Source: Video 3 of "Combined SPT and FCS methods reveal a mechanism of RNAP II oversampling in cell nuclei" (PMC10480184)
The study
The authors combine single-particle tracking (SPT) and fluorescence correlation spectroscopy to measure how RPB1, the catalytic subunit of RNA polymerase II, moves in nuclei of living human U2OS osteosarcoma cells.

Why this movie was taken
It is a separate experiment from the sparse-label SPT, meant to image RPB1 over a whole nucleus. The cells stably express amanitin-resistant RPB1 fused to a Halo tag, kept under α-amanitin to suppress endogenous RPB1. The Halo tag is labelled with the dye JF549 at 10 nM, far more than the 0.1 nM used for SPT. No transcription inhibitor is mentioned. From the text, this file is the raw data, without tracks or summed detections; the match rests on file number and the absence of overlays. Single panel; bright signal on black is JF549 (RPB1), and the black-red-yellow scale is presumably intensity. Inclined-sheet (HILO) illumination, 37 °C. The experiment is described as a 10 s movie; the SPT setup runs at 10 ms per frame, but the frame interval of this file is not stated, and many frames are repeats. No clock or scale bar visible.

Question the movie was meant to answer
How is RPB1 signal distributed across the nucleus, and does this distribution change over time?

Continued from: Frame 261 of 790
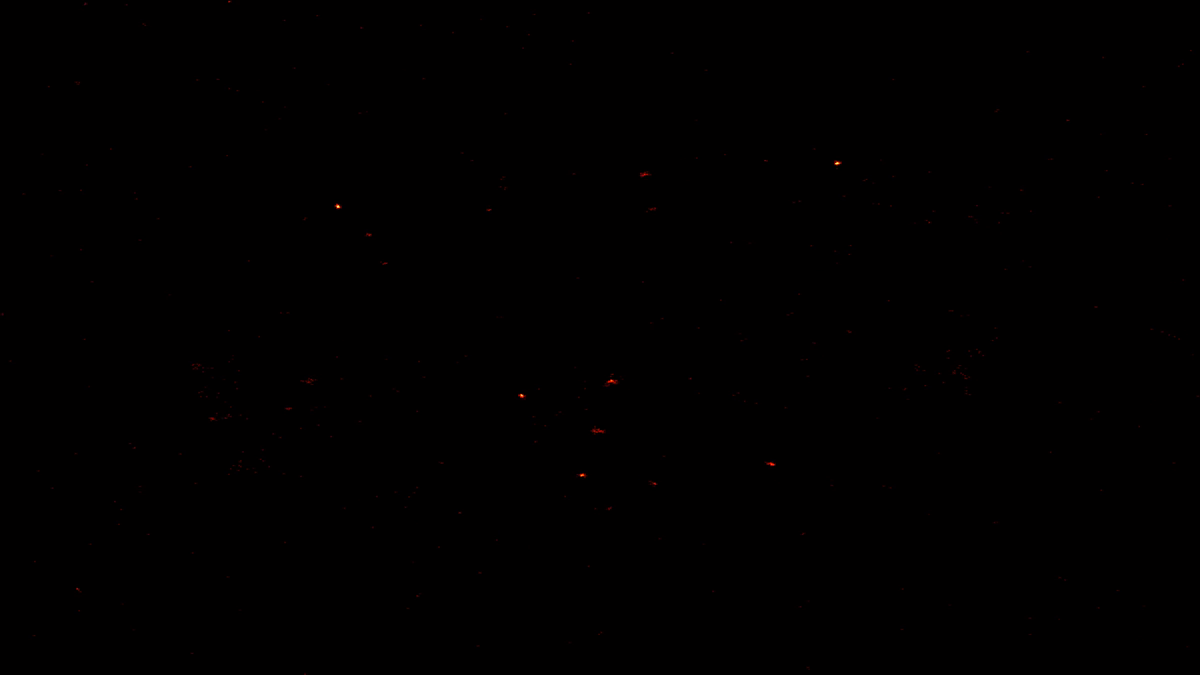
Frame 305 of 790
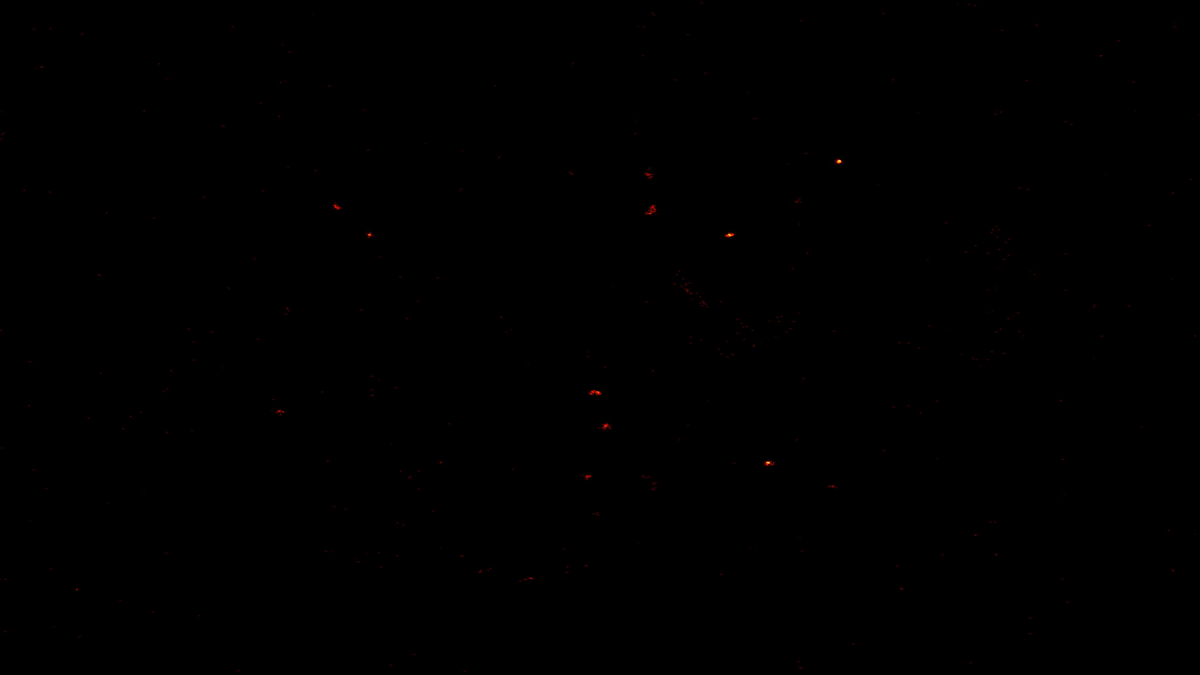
RPB1 gains one convincing bound-looking site high in the nucleus, left of and below the long-lived upper-right focus. A grainy cluster appears where there was almost no signal, condenses within a step or two into a bright spot, then stays put. A mobile polymerase slowing and being captured on chromatin would fit this order, with refocusing the main alternative; persistence argues against a passing molecule.

Near the centre, RPB1 leaves two sites early: one focus vanishes without spreading, as bleaching or fast release might look, while its right neighbour dims into faint grain. A focus later forms slightly below and left of that neighbour's old site and broadens. The long empty gap makes a direct hop unlikely.

The lone focus below the centre dims, partly recovers and dims again, so its signal fluctuates reversibly. The lower-right focus tightens and holds, favouring bound polymerase, but the left-flank focus finally weakens and stretches. With sharp foci still few, these arrivals have not reversed the earlier net loss.

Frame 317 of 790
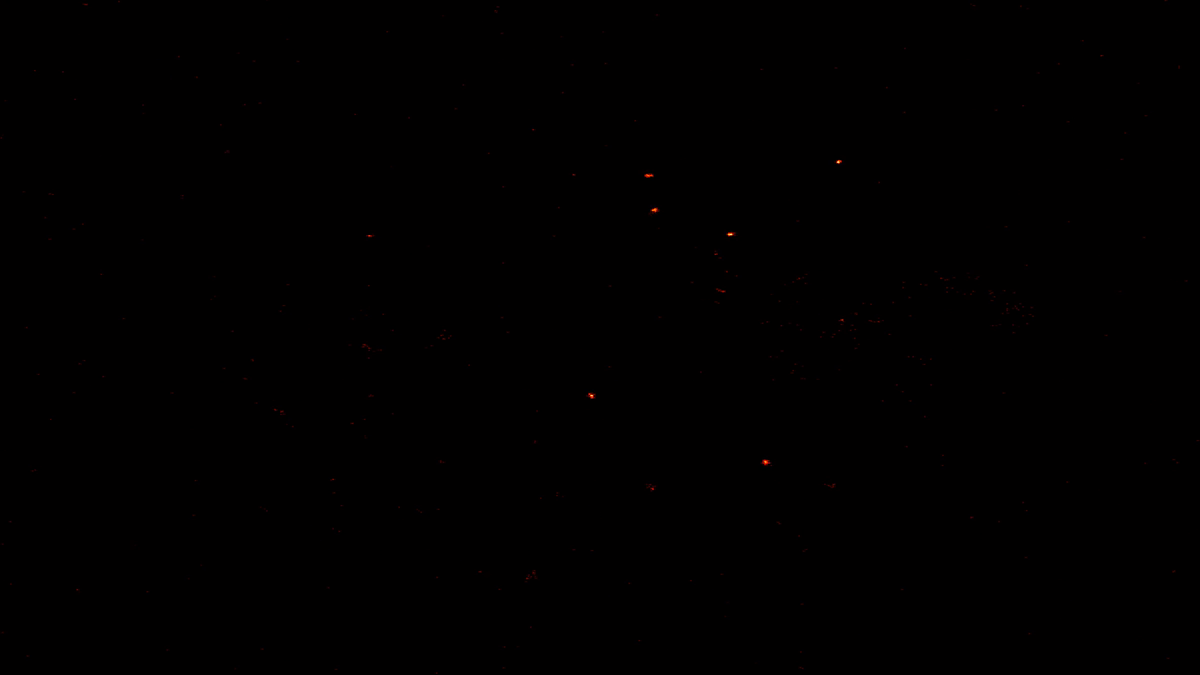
RPB1 becomes more tightly confined at several occupied sites while weaker sites empty. The focus that had broadened near the nuclear centre draws in and brightens early, then holds, and the two foci high in the nucleus tighten more gradually. Tethered polymerases losing some local mobility would fit, as would better focus or the loss of a dimmer molecule beside a brighter one.

Below the central focus, its near neighbour fades and a lower one disappears sooner. The central focus and its neighbour stood side by side before either changed, so they are separate molecules rather than one hopping. On the upper left flank, one of two foci vanishes while the other stays and later dims, again as independent molecules would. The one lost had been among the longest-lived in the nucleus; its final drop takes about as long as each image averages, as release or bleaching of a single polymerase would look.

Right of centre, faint grain spreads toward the flank, possibly mobile polymerase, and a weak focus persists within it, perhaps early capture. The recent arrival high in the nucleus stays sharp, strengthening the case for binding there.

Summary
RNA polymerase II diffuses through the nucleus, binds chromatin, often briefly, and from other work stays for minutes when elongating. Here RPB1 appears as sharp foci, probably bound polymerases or small clusters, and faint grain that is probably mobile or out-of-focus molecules, since it follows blurred signal in the companion raw recording of the same nucleus. About 37 foci are visible at frame 19. Exchange is local throughout, but it is not balanced: six of the sharpest foci drop out between frames 45 and 51, and only about 22 foci remain by frame 65. The number then stays near 20 until about frame 205, falls to 11 by frame 223 and to six by frame 317, despite a well-held arrival late on. Total signal above the final level falls by about 85% from frame 19 to 317, and grain falls by roughly three-quarters. Release alone should have enriched the mobile pool, so bleaching probably explains most of the loss; the rest of the file continues the decline until almost nothing is left. Most strong foci end in one abrupt step, as expected for one polymerase or one dye. Each image appears to pool about ten file frames, which turns such steps into ramps. If the file spans the stated 10 s, each image covers about 0.13 s and frame 317 falls near 4 s; the true interval is not stated.

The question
The movie answers the question partly. RPB1 foci are widely distributed, with no dominant compartment. Summed over frames 1–317, at least one large gap inside the nucleus holds neither foci nor grain above the level outside it, early and late alike, as a nucleolus would; no marker confirms this. Individual sites exchange throughout, and the visible population thins in two main phases, before frame 65 and after frame 205. By frame 317 the lower and left flanks are nearly empty, but too few foci remain to call this redistribution. Bleaching, averaging and the uncertain time base prevent conclusions about true binding times.

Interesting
First, RPB1 occupies an upper-right site and an upper-left site in every sampled frame from the start to about frames 321 and 307, and each then goes dark abruptly. These could be elongating polymerases, but clusters in mouse fibroblasts last about 8 s (PMC5080603), so a few seconds of persistence cannot separate the two, and bleaching may have set the end. Confidence is high for occupancy, low for cause. Time-lapse imaging at several exposure intervals, with histone-Halo as a bleaching control, and nascent RNA labelling at the site would test it.

Second, RPB1 returns to some sites, but in two ways. Foci often dim to a trace and recover in place, as right of centre between frames 85 and 113, which suits a tethered polymerase whose dye or focus fluctuates. At sites that had gone fully dark, 8 of 49 new foci fell where one had been before, against about 6 (range 2–10) expected for random positions. The movie therefore gives no evidence for rebinding hubs. Confidence is moderate, limited by small numbers. Two-colour sparse labelling over longer times would test it.

Third, RPB1 grain often condenses into a focus (by frames 123 and 305), and one focus opens into a halo of grain as it fades (frames 223–235), perhaps capture and release. Confidence is moderate for the sequence, low for the mechanism. Tracking unaveraged 10 ms data, with and without an initiation inhibitor such as triptolide, would test it.

